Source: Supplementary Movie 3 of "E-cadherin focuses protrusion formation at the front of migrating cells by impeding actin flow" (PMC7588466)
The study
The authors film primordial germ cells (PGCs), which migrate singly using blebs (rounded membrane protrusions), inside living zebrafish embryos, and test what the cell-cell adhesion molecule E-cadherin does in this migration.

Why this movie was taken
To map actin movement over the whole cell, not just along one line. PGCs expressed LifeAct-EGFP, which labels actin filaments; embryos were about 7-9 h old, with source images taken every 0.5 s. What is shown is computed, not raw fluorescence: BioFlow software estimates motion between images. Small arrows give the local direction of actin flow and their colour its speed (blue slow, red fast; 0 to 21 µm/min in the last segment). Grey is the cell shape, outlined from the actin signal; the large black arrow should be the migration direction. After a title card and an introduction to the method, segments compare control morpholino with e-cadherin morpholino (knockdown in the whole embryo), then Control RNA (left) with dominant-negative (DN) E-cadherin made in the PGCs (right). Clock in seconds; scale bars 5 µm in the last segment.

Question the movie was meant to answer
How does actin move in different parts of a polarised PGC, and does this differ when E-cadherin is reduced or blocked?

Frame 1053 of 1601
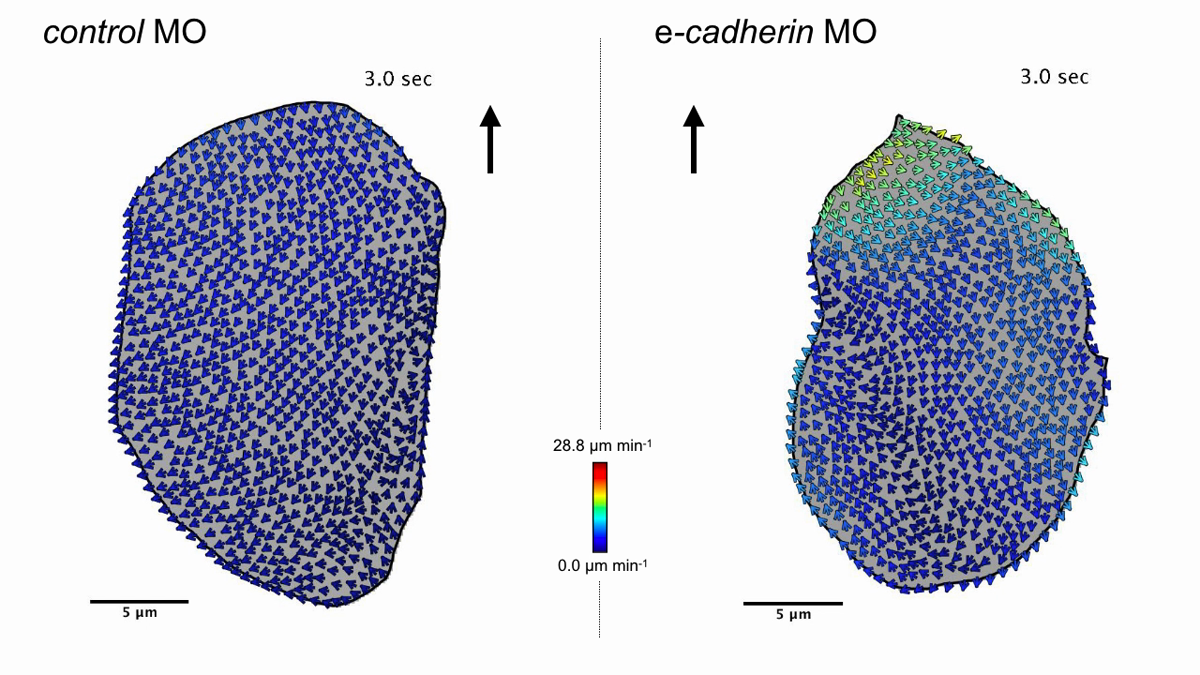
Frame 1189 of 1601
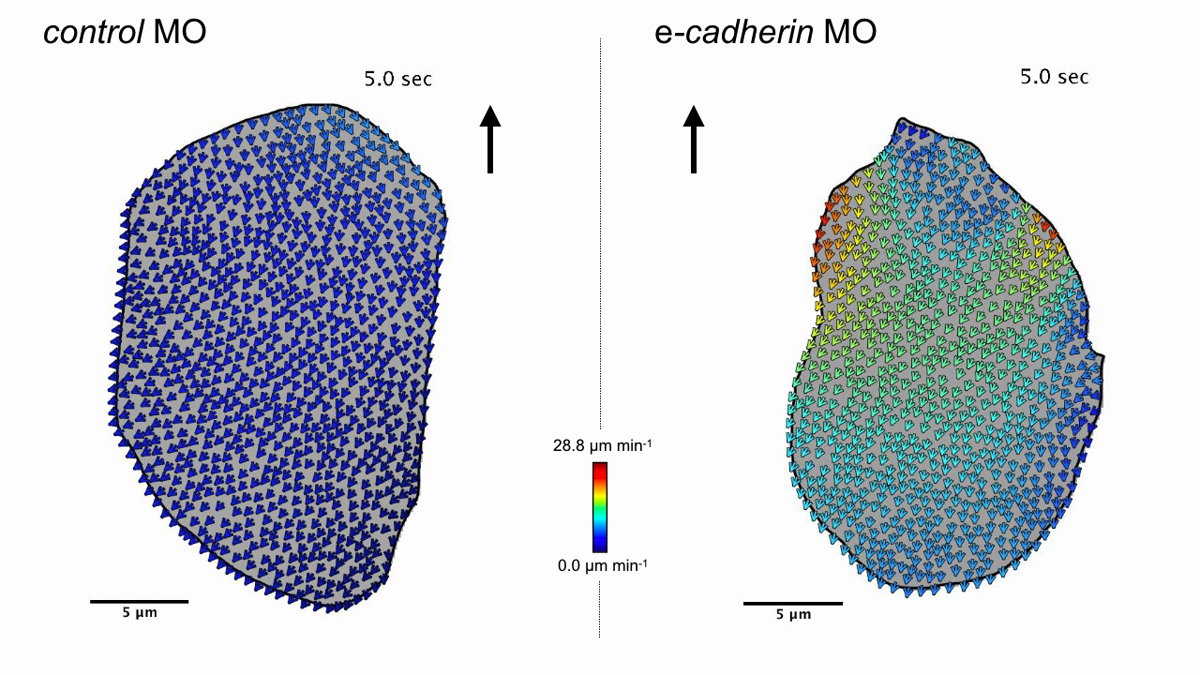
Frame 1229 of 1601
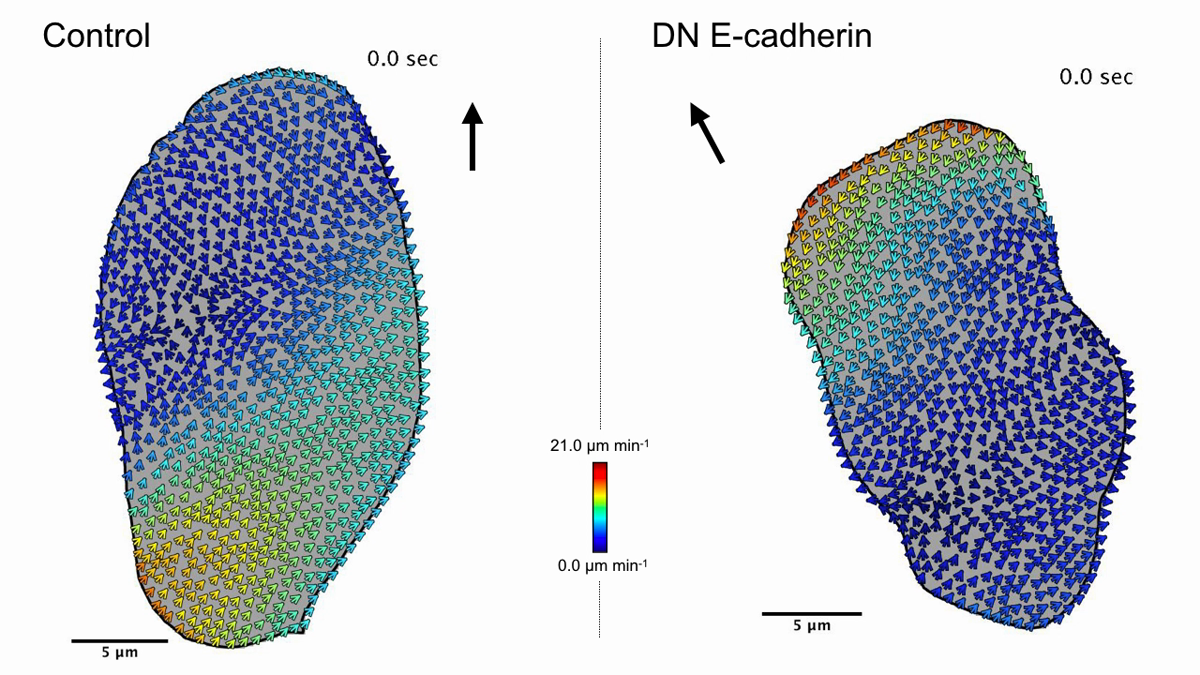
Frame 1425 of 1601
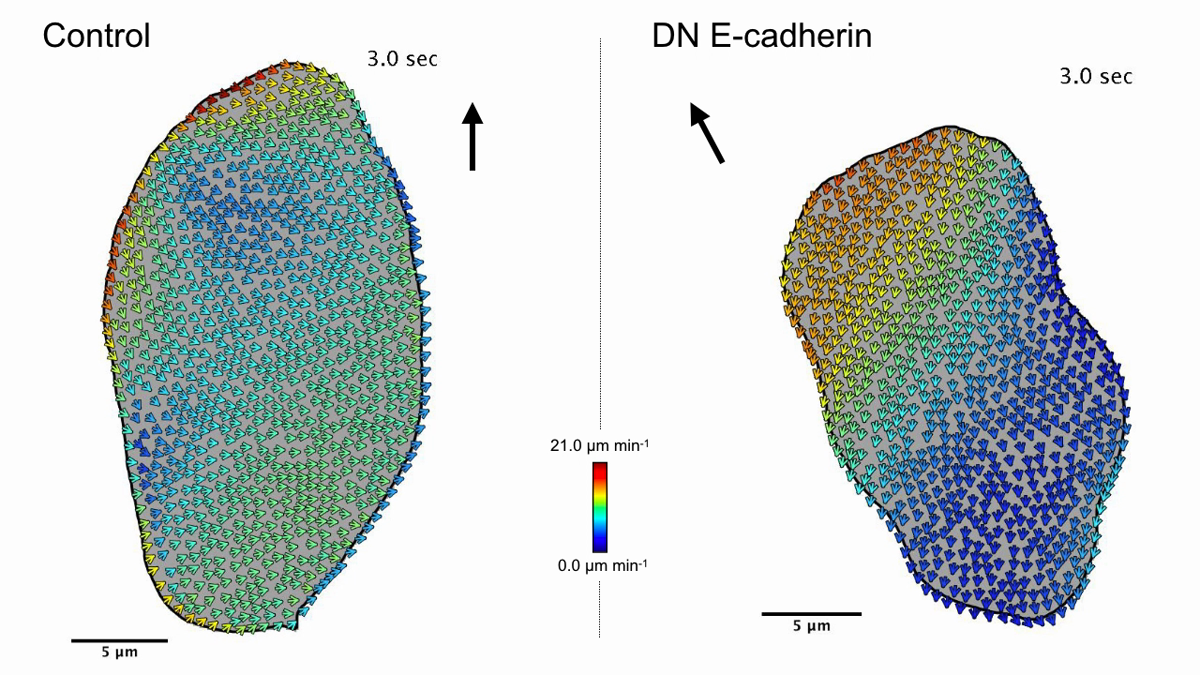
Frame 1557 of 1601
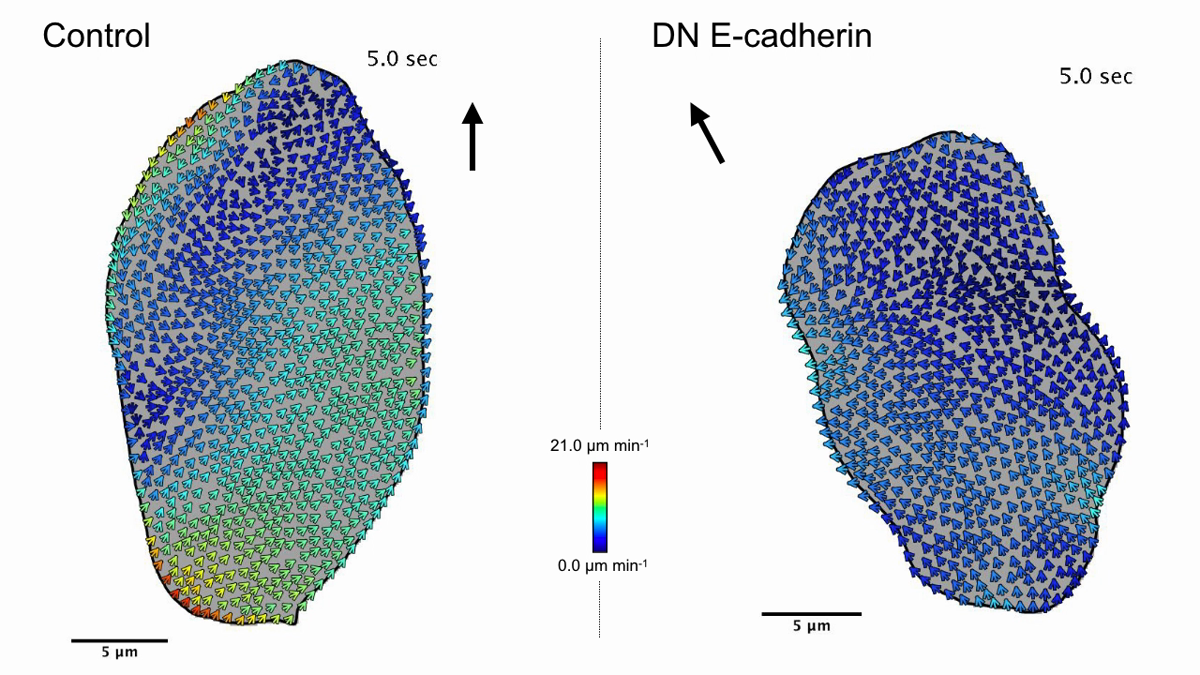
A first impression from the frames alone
Actin keeps moving sideways into a flank whose edge does not move out. Seen: from 0 to 5 s the middle and rear actin of the RNA control carries a sideways component toward the same flank, at roughly a third to a half of the 21 µm/min scale. That flank's outline stays in place, while the opposite front-to-middle edge draws in slightly. Arrows just inside the flank are clearly faster than those on its edge, most obviously at 3 s. Arithmetic: 7-10 µm/min for 5 s would carry material 0.6-0.8 µm, which should be visible as edge displacement. Inference: the actin may pass out of the focal plane (the cortex or the whole cell rolling about its long axis), be disassembled or compacted at that flank, or the optical-flow solution may be forced down at the mask edge. Rolling or one-sided disassembly would be a mode of cortical movement that the front-to-rear, four-zone analysis cannot show, because it pools left and right flanks.

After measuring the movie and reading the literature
Sideways actin flow partly reflects the cell shifting
In one of four filmed germ cells the actin arrows point steadily to one side, but much of that flank does move outward too, so the flow probably records mainly a shift of the cell, with a mismatch left along the lower flank that this movie cannot explain.

The first reader saw actin in the RNA control cell moving sideways into a flank that stayed still. What could not be tested comes first: this movie has no raw fluorescence, no neighbouring tissue and no depth, so rolling, tissue drift and loss of actin at the flank remain untested.

The sideways flow is seen in one of four cells, in all eleven fields: 80-100% of arrows point right, averaging 5.1 µm/min. Edge arrows are slower than those just inside in all seven flank bands.

The stationary flank holds for only part of the edge. In three of seven bands, upper and middle, the outline moves out by 0.3-0.6 µm in 5 s, matching the inside flow in two of them. The opposite edge moves in, and the outline centre shifts right at 5.3 µm/min, close to the mean lateral flow. Among the four cells, the one with strong lateral flow is the one with strong lateral shift. A raw control cell in Movie 1, not shown to be the same cell, also slid sideways, nearly 2 µm in 24 s. I therefore think cell shift plus rear retraction, displayed in the laboratory frame, is the main source of the flow, at about 0.6.

Several results weaken this. Flow and outline steps hardly correlate from field to field (r 0.20-0.27), and axial flow and centre movement disagree, 2.0 against 5.9 µm/min. Part of the centre shift is rear-left retraction rather than translation.

In the four lower bands the mismatch is real in the display: outline 1.5-2.2 µm/min, inside flow 5.6-8.0, which lateral shift alone, at 4.3-5.3, does not explain. An edge effect is plausible. The outermost layer jumps four times as much as the next one in this cell, BioFlow treats boundary velocity separately, and a masked synthetic shift is underestimated by about half at its edge. But the synthetic solver was not BioFlow, the other three cells show weak or opposite jumps, and inward edges in this cell read faster. Compaction or out-of-plane loss is a live rival, compatible with a 4% fall in section area.

Fig. 2f and Supplementary Fig. 5 report only front-rear velocity with sides pooled; Fig. 3c shows contours without flow. The nearest opened paper, PMC6391022, shows cytoplasmic flow with body retraction in the same cells. The reader is right that pooling hides lateral motion, but one cell over five seconds with no cause tested is of low interest.

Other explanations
1. Local compaction, disassembly or out-of-plane flow at the lower right flank: about 0.35 for the residual. For: outline 1.5-2.2 vs inside 5.6-8.0 in 4 of 7 bands, 4% area loss. Against: the edge layer jump; no intensity data to test it.
2. Rolling of the cell or cortex: about 0.1. For: nothing measured excludes it; the raw Movie 1 nuclear-edge box moved less than the flanks, though that box is unreliable. Against: left and upper right outlines both translate, which rolling in place would not give. Untested: upper versus lower surface.
3. Tissue or stage drift as the source of the shift: cannot be separated from active movement. Fixed Movie 1 background boxes moved -0.18 and -0.33 µm, the latter mostly one jump; dark background cannot test tissue drift. The paper names tissue-drift correction for migration speed only, in the passage read.
4. Interior flow filled in by the fluid model where texture is weak: possible. The nuclear region is dim in raw LifeAct and BioFlow constrains flow to be fluid-like. Inference.

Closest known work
Nearest opened: PMC6391022 (passages read): same lab, BioFlow on cytoplasmic GFP in zebrafish PGCs, flow into blebs with contraction of the cell body and distant domains. Same: flow following body retraction. Different: cytoplasm, not actin; no sideways flow against a still flank in the passages read.
PMC5569094 (BioFlow; passages read): separate boundary velocity and an explicit out-of-plane term; does not describe a lagging edge layer in the passages read.
PMC7588466 (source; opened): same cells, axial component only.
PMC9473612 and PMC4269833 (search results only, checks, not opened): retrograde cortical flow in Drosophila PGCs; chiral counter-rotating flow in the worm zygote.
Left as new: only the unexplained lower-flank mismatch in one cell.

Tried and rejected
Matching the Movie 3 control outline to raw Movie 1 cells: best overlap 0.92 with Movie 1 Control, but in conflicting orientations, so identity is not shown. Nuclear rotation: no usable texture. First outline measurement was contaminated by arrowheads and redone with a rolling minimum. Step-by-step agreement of flow and outline: weak. A general edge-layer artefact across all cells: not shown, strong in 1 of 4. My earlier statement that both edges simply translate was too broad and is narrowed to the upper and middle flank.

